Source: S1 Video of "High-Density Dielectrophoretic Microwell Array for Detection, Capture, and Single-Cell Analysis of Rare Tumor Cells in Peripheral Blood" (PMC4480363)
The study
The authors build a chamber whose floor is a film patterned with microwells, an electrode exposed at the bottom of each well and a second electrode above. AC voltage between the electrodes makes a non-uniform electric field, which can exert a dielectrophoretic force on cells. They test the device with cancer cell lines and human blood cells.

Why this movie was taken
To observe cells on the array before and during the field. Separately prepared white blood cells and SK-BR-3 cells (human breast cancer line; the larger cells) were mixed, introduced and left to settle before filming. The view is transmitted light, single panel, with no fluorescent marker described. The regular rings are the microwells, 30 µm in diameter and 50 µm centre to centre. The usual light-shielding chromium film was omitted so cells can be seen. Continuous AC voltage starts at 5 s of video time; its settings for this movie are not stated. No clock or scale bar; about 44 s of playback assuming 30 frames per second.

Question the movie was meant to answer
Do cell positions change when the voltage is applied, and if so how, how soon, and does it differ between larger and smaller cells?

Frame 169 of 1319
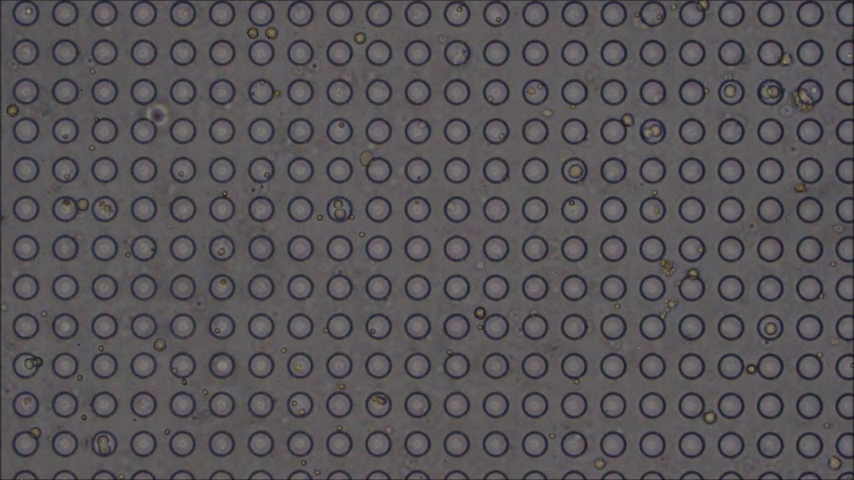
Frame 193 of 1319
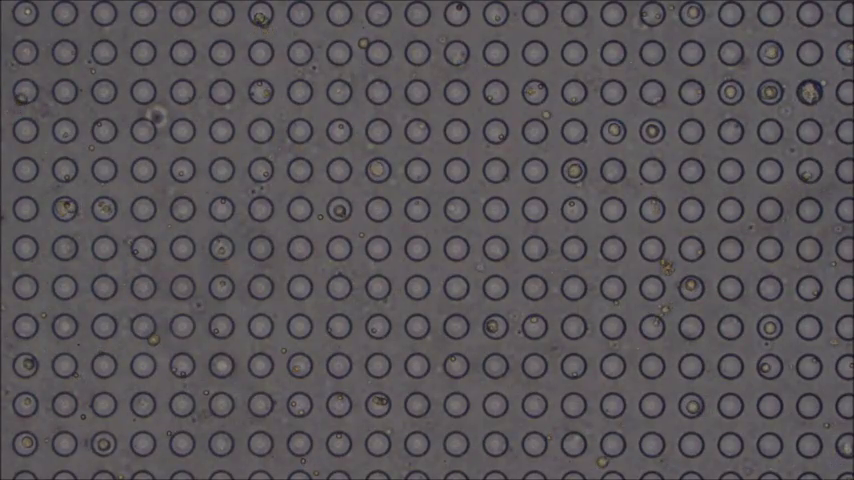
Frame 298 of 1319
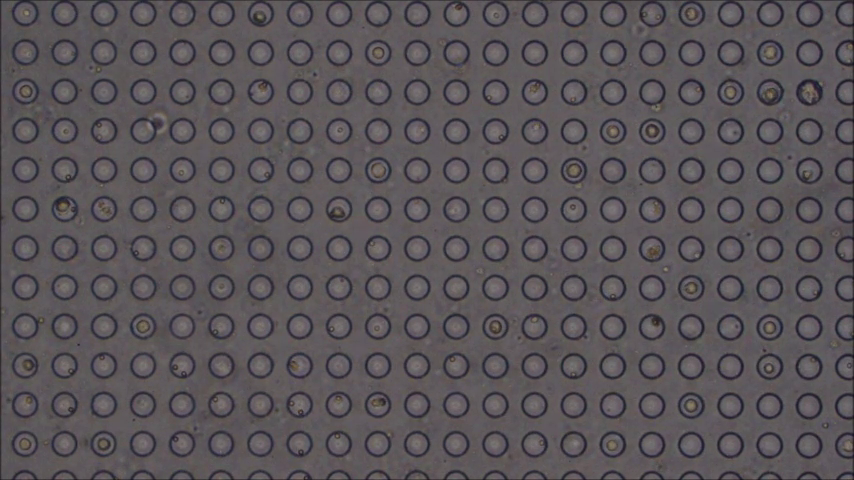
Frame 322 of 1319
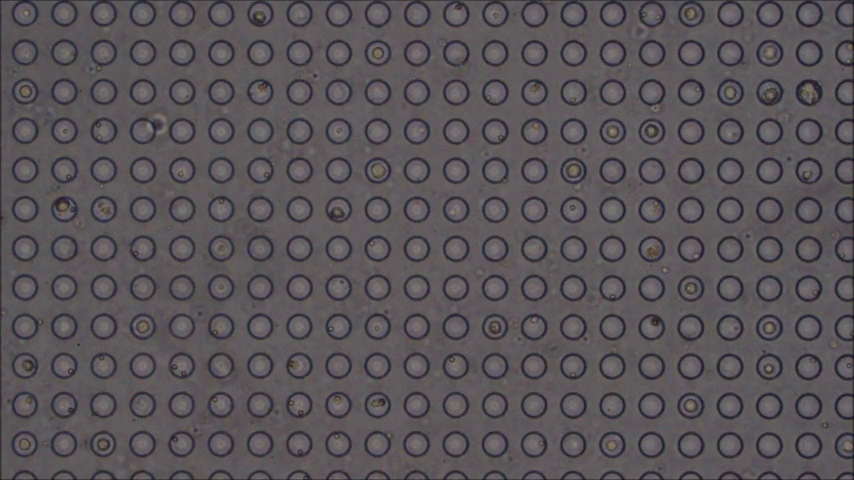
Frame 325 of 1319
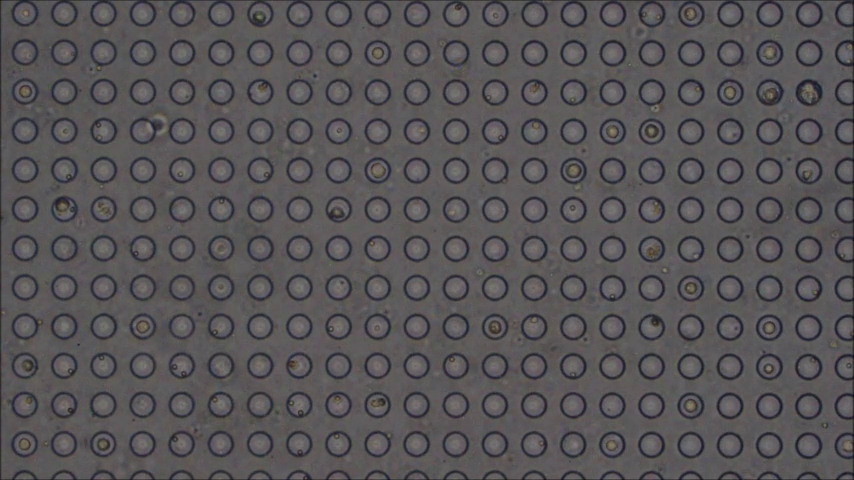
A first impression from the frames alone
A pale body seems to leave one well after onset and later joins the pair in the next well. Seen, at low contrast: a faint body lies inside the upper well before the field. A pale body is at its lower inner edge at 189-193, at or across the rim at 226-264, and clearly on the film by 298. It then crosses slowly to the pair's well and merges by about 772. The notes report this late capture but trace no origin and state that no release was seen. Inference: if it is one body, the field (or lift followed by drift) removed it from a well, and it was later attracted, so well occupancy is not strictly one-way.

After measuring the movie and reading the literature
A cell drifting over a well, not expelled
One pale body that seems to leave a microwell when the voltage comes on was already sliding across the image for five seconds beforehand, along with about two dozen other drifting specks, so it was most likely floating over the well and not pushed out of it.

The device pulls cells into wells when AC voltage is applied. The first reader saw one pale body that seemed to do the reverse: inside a well before the field, at its rim soon after, on the film by frame 298, and finally in the next well with a stacked pair. The test that would settle it, the body's height, cannot be run: there is no focus series. What can be tested is whether the field set it moving.

Half of the reading holds. One body (1 of 1) can be followed without a break from frame 1 to its merger near frame 772.

The causal half does not. The body was not resting in the well. In frame 1 it is at the right edge, and it slides down the image through the whole field-free period. Its downward speed was 1.15 +/- 0.06 px/s before the field and 1.16 +/- 0.06 in frames 175-240. Settled cells, by contrast, are almost still and then leave their places just after frame 172 (6 of 6). In a field-wide count before the voltage, 25 features moved, 23 of them downward, and the pale body was found among them blind; none of 51 features near well centres moved. Three cells in wells shifted by less than 0.1 px. Stage drift is therefore out, and a slow shared drift of unsettled bodies is in.

The likeliest picture, at about 85%, is a pale cell or ghost floating above the film. The chamber has a 1 mm gap over 40 um wells. A dark ghost that starts outside any well drifts the same way and crosses the rims of two wells with the same bright crescent inside. That flow drives the drift is inferred, not measured.

Several results do not favour this reading. Over frames 175-300 the body went faster, 1.75 px/s, chiefly while crossing the rim, and the dark ghost also sped up, 0.81 to 2.00 px/s; the field may have altered the flow or added a pull. The bright core lay within the ring until about frame 205. The halo beyond the wall was not distinctive. No mover began near a well centre, where about three of 25 might be expected. Expulsion by the field is left at about 5%.

The paper describes capture only in its text and video legend, and Figs 1 and 2 and S1, S4 and S6 Figs do not show the event. A related microwell paper describes the same physics. Nothing biological is new. The caution is narrow: in this movie, a body seen within a ring need not be in the well.

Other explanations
1. Pushed out of the well by the field (negative dielectrophoresis): about 5%. For: rim crossed after onset; faster spell in 218-271; core within the ring beforehand; sharpening could be rising from below. Against: moved for 5 s without field; same speed in the first ~2 s of field, while settled cells respond just after frame 172; later enters another well with the field still on. 2. Loose in the well's upper part and carried out by flow, no field effect on exit: about 8%. For: sharpening is ambiguous in direction; point (d) above. Against: 0 of 51 near-centre features move before the field; wells are 40 um deep; it starts at the right edge in frame 1. 3. Two different bodies: about 1% (unbroken track). 4. Stage drift or codec: about 1%.

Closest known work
Nearest opened besides the source: PMC4641639 (passages): electroactive microwells trap cells by positive DEP, and negative DEP repels particles from electrodes; same physics; no drifting body or exit in what I read. PMC4480363 (opened): the same movie, capture only. PMC7143322 and PMC6771916 (abstracts only): deliberate release of trapped cells, not shown here. What is left as new: nothing biological; only a caution for reading such movies.

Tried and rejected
Height from focus: not decidable, sharpening fits sinking from above or rising from below. Halo beyond the wall as proof of floating: not distinctive (18 of 210; approximate lattice, rest of that script failed). Velocity step at onset: absent in 175-240, but 175-300 is faster. Second apparent exit at 456,51: seen drifting before the field by eye, but its track is noisy (1.5 px scatter), so it is not counted. Unreliable tracks not used: ghost at 640,25, spot at 547,112, and the main track after about 430 in a check (box clipped).

